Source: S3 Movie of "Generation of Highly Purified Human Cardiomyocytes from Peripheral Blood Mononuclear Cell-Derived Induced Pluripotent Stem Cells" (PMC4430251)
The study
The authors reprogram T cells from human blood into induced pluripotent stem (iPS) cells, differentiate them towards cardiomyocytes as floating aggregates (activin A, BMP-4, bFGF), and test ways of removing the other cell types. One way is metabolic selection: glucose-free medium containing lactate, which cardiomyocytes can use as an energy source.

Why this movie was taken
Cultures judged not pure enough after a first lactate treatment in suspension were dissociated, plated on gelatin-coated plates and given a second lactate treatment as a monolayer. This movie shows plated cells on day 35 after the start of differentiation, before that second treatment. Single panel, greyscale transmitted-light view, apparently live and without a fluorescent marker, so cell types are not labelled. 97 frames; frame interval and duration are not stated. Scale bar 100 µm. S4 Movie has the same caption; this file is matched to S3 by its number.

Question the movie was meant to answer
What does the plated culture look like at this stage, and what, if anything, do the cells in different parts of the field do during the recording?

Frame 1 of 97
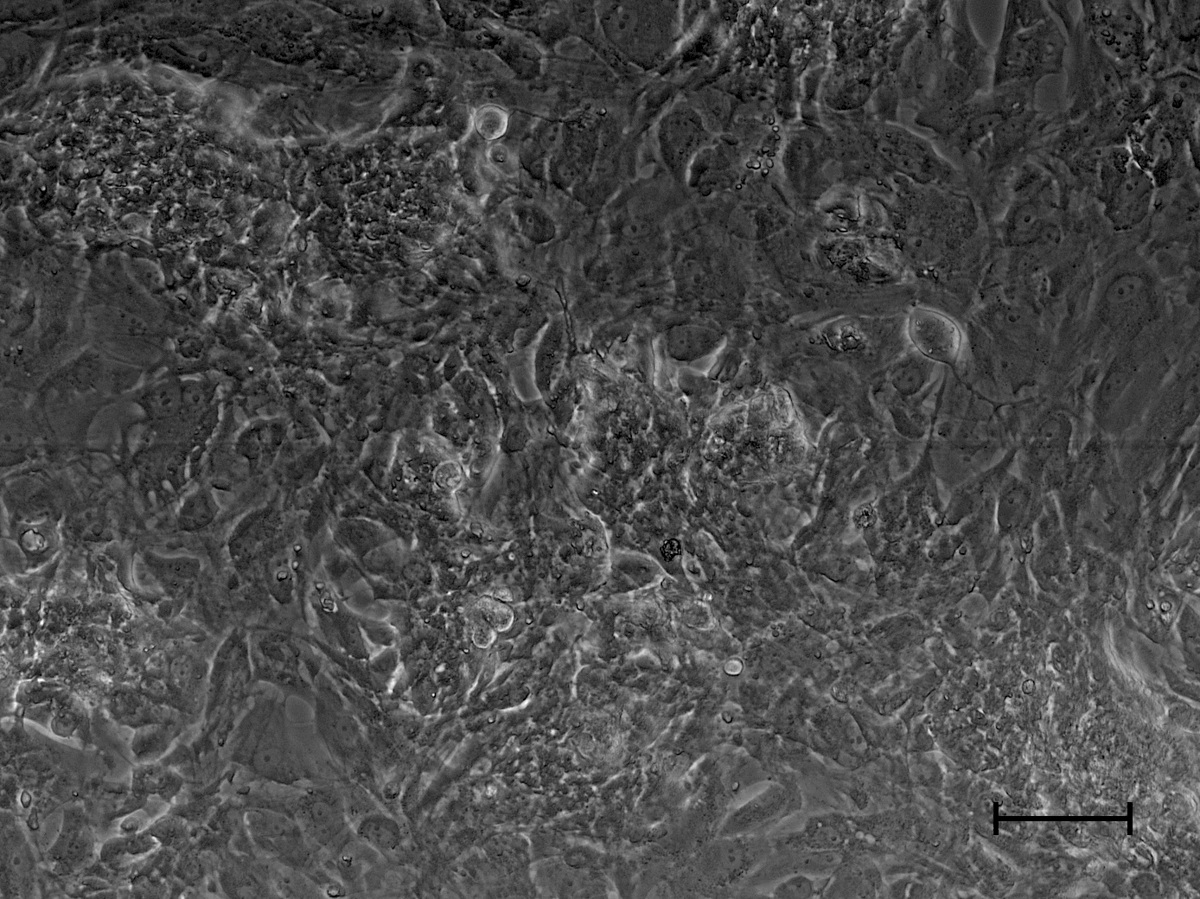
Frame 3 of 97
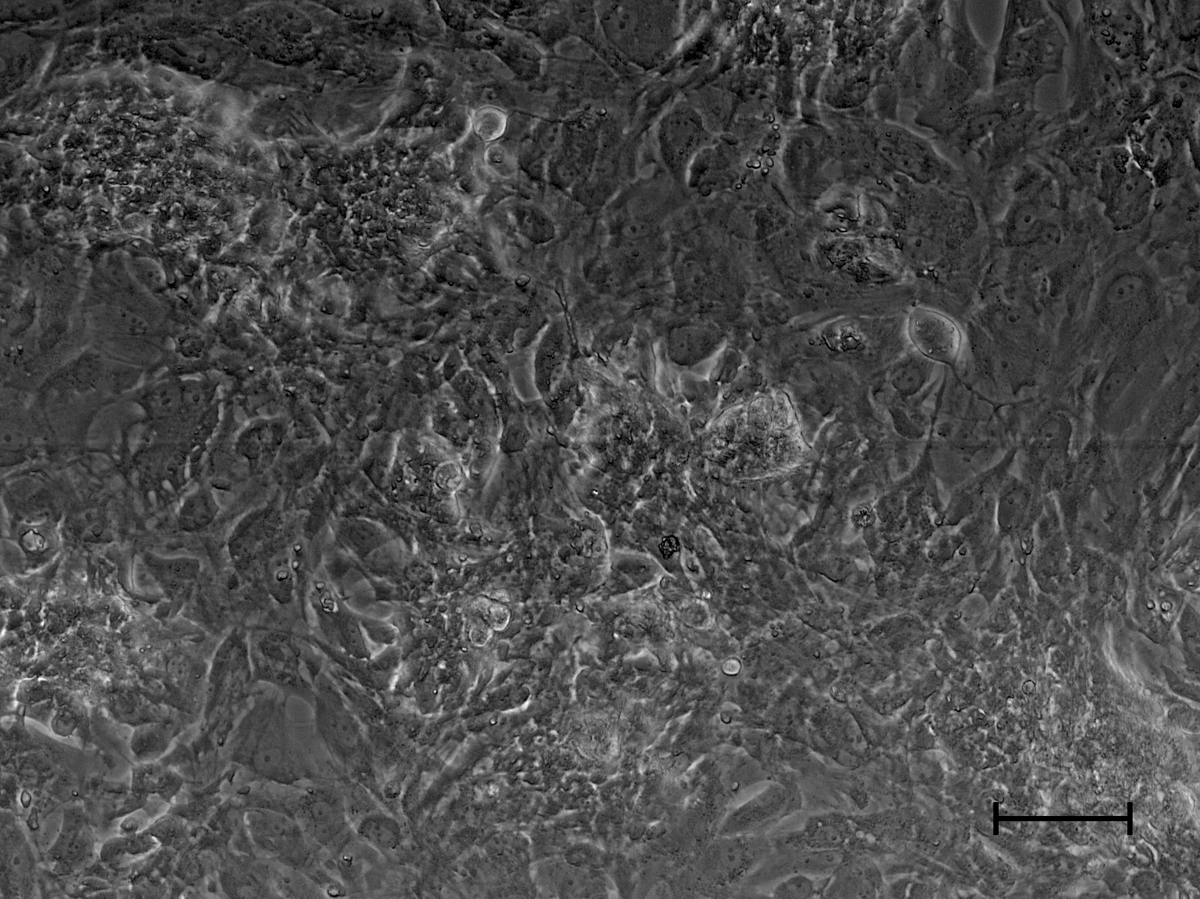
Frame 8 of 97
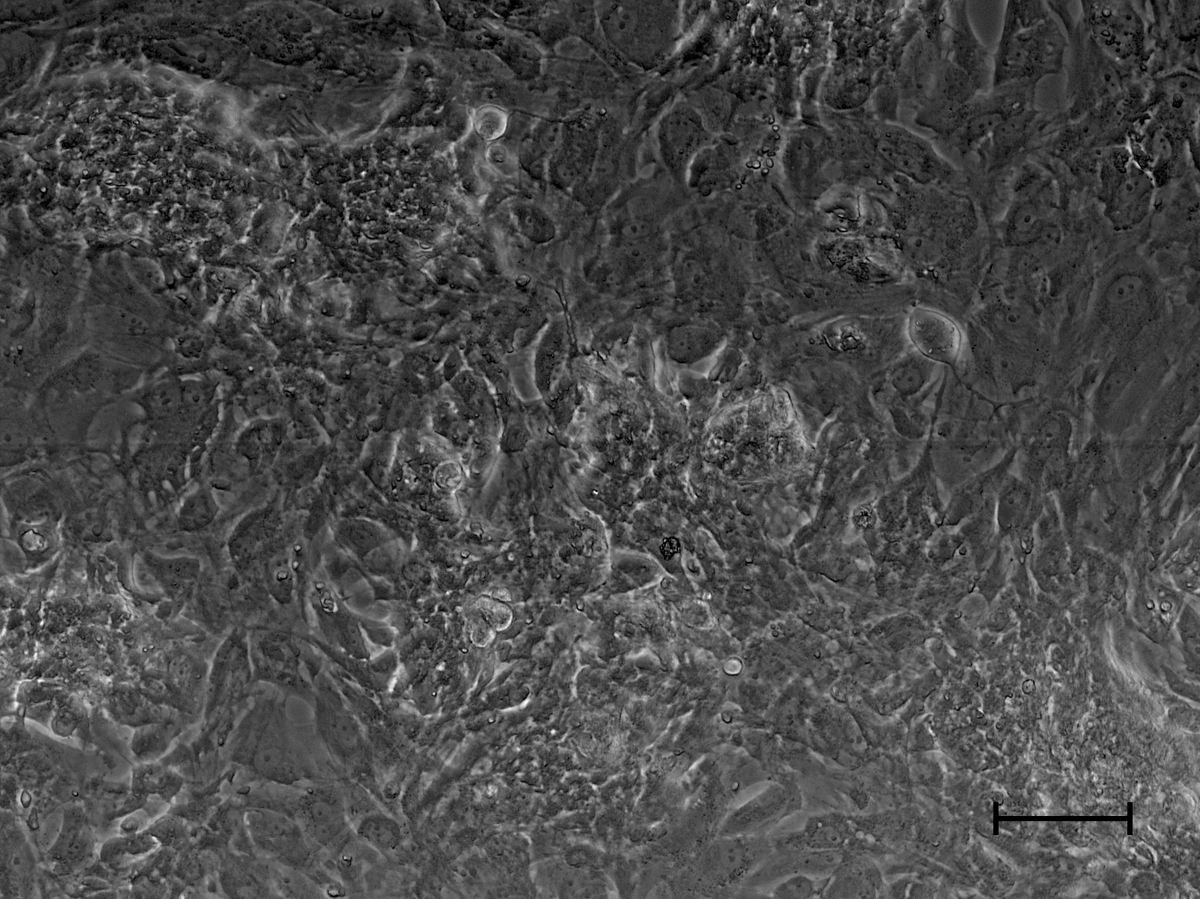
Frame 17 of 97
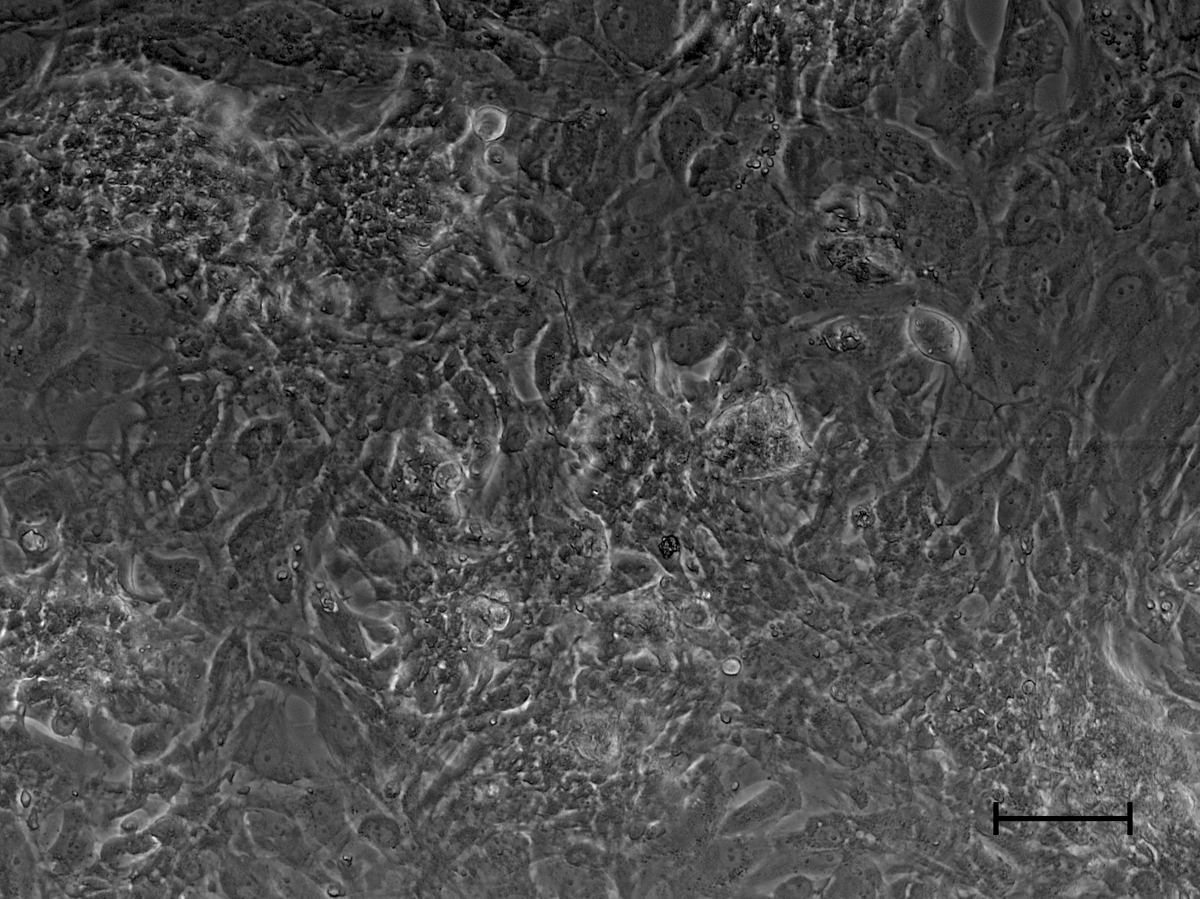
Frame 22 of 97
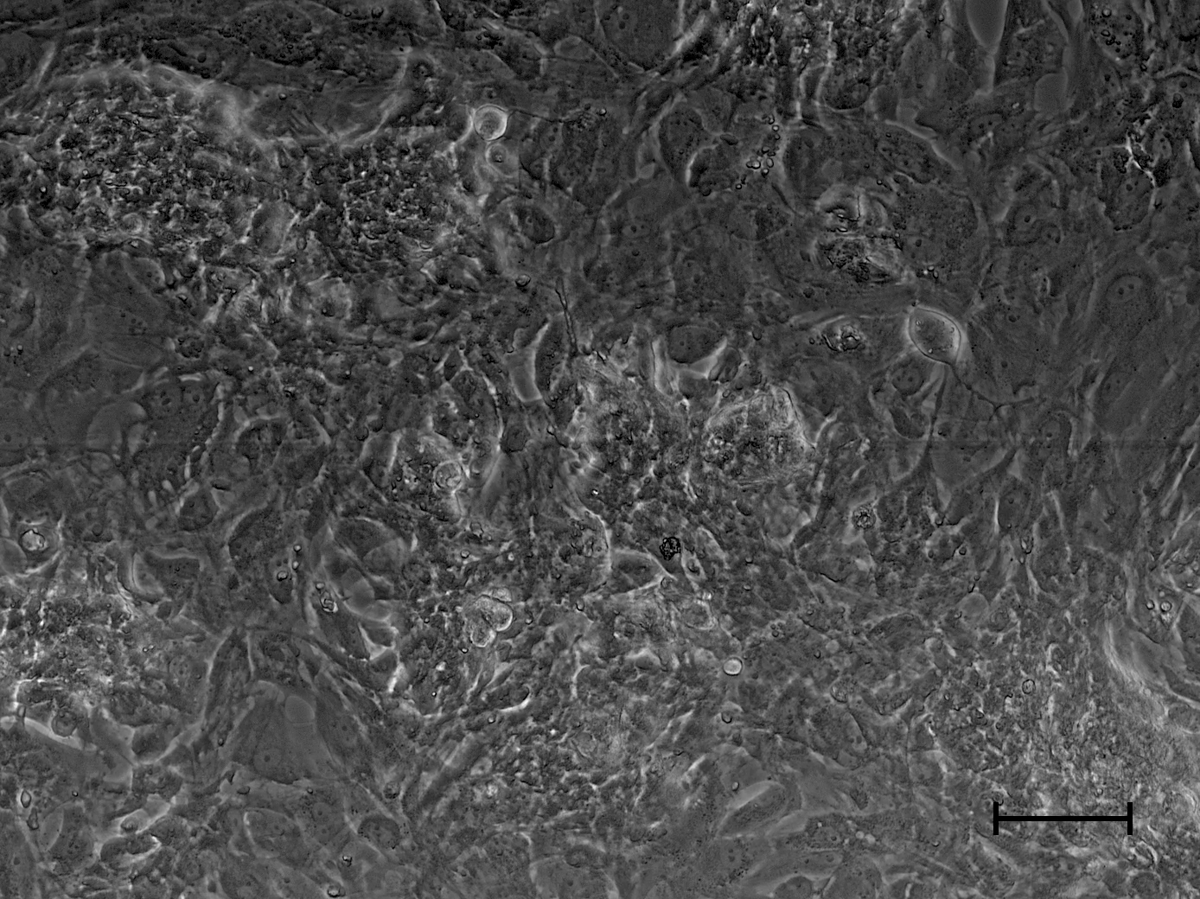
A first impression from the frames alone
Separated contractile islands beat as one, across flat cells that do not visibly shorten. Frames: at least eight compact patches, up to about 750 micrometres apart, start all seven beats within about one frame of each other, while much of the flat layer between them stays still or is only dragged. Established: independent cardiomyocyte pacemakers drift apart unless coupled, and non-myocytes with connexins can passively relay current over short gaps. Inference: the islands share one electrical network. The bridge could be thin, weakly contracting or buried cardiomyocytes, or non-myocytes. If non-myocytes carry it, removing them with the second lactate treatment could uncouple the islands, so purification might change the rhythm as well as the composition. Mechanical triggering remains possible.

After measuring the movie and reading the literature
Separate heart-cell islands beat together before purification
In both films of mixed, unpurified cultures, islands of lab-grown human heart cells beat in step across flat cells that mostly look stretched rather than contracting; what carries the signal between them is untested.

What could not be tested comes first. The films carry no voltage, calcium or cell-type label, the frame interval is unknown, and no dish was filmed before and after purification. The carrier of the signal, and any effect of purification, are therefore untested.

What is seen is firm. The unpurified culture is a patchwork in which granular islands shorten inward and the flat cells between them are pulled. In S3, 6 of 6 separated regions beat on 7 of 7 beats within 0.25 frame of the field mean, over up to 744 um. Nine hand-placed boxes agree within 0.39 frame at half-rise, although the spread reaches 0.78 frame at the foot of the rise. S4 repeats it: 13 of 13 contracting patches beat 9 of 9 times, 12 of them within 0.38 frame and one small patch up to 0.98 frame off. Frames are not repeated.

The flat layer in S3 is not still. Motion decays from 2.4 um in islands to under 0.1 um beyond 150 um, and mean area strain outside islands is stretch. Yet the gaps are less clean than they look. At looser thresholds many islands are only 20-60 um apart, and two keep 92-136 um without detected contraction. S4 gaps contain small contracting patches.

Synchrony is not forced by the dish or camera. Aggregates in S1 and S2 are out of step. In purified S5 one strand keeps a different rhythm from the main tissue for its first three beats, coinciding only at the fourth. I first read this as isolation by bare plastic. A closer look shows thin processes along the bottom edge joining the strand to tissue on the main rhythm, with the change-over between. One strand in another culture cannot show that removing non-myocytes uncoupled it, and it shows that thin connections need not synchronise.

The best explanation is a coupled cell layer, probably electrical. Fig 3B supports both carriers: nucleated troponin-negative strips between islands, and thin troponin-positive extensions that could be hidden bridges. I favour cardiomyocyte routes slightly, because small links and frame-edge contacts are common. Mechanical triggering remains possible.

In the passages read, the source paper shows the islands, connexin 43 between cardiomyocytes and dye coupling inside clusters, not timing between islands. The nearest opened paper joins mouse cardiomyocytes through fibroblasts on a chip. What remains new is a human iPS-cell example in two fields: real, repeated, but of a known kind.

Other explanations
1. Hidden, thin or isometric cardiomyocyte bridges, or routes outside the frame (0.55). For: Fig 3B shows thin cTnT-positive extensions; gaps shrink to 20-60 um for many pairs as the threshold is loosened; small contracting patches lie in S4 gaps; several islands touch the frame edge. Against: two S3 islands keep 92-136 um without detected contraction in the field at every threshold from -0.5% to -2%.
2. Non-myocyte electrical bridges (0.30). For: Fig 3B shows nucleated cTnT-negative strips between islands; fibroblast inserts transmit up to 300 um (review). Against: gap cells and connexins are unidentified here; in S5 thin processes fail to synchronise a strand.
3. Mechanical triggering (0.10). For: layer is pulled in phase out to about 150 um. Against: displacement is under 0.1 um beyond that; unknown frame time prevents exclusion.
4. Chance match of independent pacemakers (<0.01): 2 of 2 fields, fixed offsets.
5. Vibration or flicker (<0.01): local inward strain, far field near noise; S5 shows two rhythms in one field.

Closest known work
Nearest opened: PMC3123623 (passages). Embryonic mouse cardiomyocytes joined by one or two fibroblasts on a chip synchronise (delay about 3 ms with one, 11 ms with two), sometimes losing and regaining synchrony. Same: myocyte groups in step across a non-myocyte. Differs: built chains with electrical recording and known cell types.
PMC12909674 (passages): review citing Gaudesius 2003 (not opened; fibroblast inserts up to 300 um) and Goshima & Tonomura 1969 (not opened; conducting bridges in culture).
PMC4886689 (passages): electrotonic conduction across scar in mouse heart, partly connexin 43.
PMC8178324 (passages): synchronisation in mouse and hES clusters; says fibroblasts suppress synchronisation.
PMC8313529 (abstract only): mechanical communication between cardiac spheroids.
Left as new: a human iPS-derived example in two unlabelled fields, with the strain of the gap layer measured.

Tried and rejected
Looped or duplicate frames: none. Whole-field shake: rejected by local inward strain. Propagation order from sub-frame offsets: not usable, offsets change with threshold. Completely still gaps: replaced by stretch that decays with distance. My first claim that S5 pieces are separated by bare plastic: withdrawn after finding thin processes joining them at the bottom edge. My first S4 count of three regions missed small patches; the finer count is 13, all beating 9 of 9 times. S1/S2 block analysis is coarse, and touching aggregates drag each other.

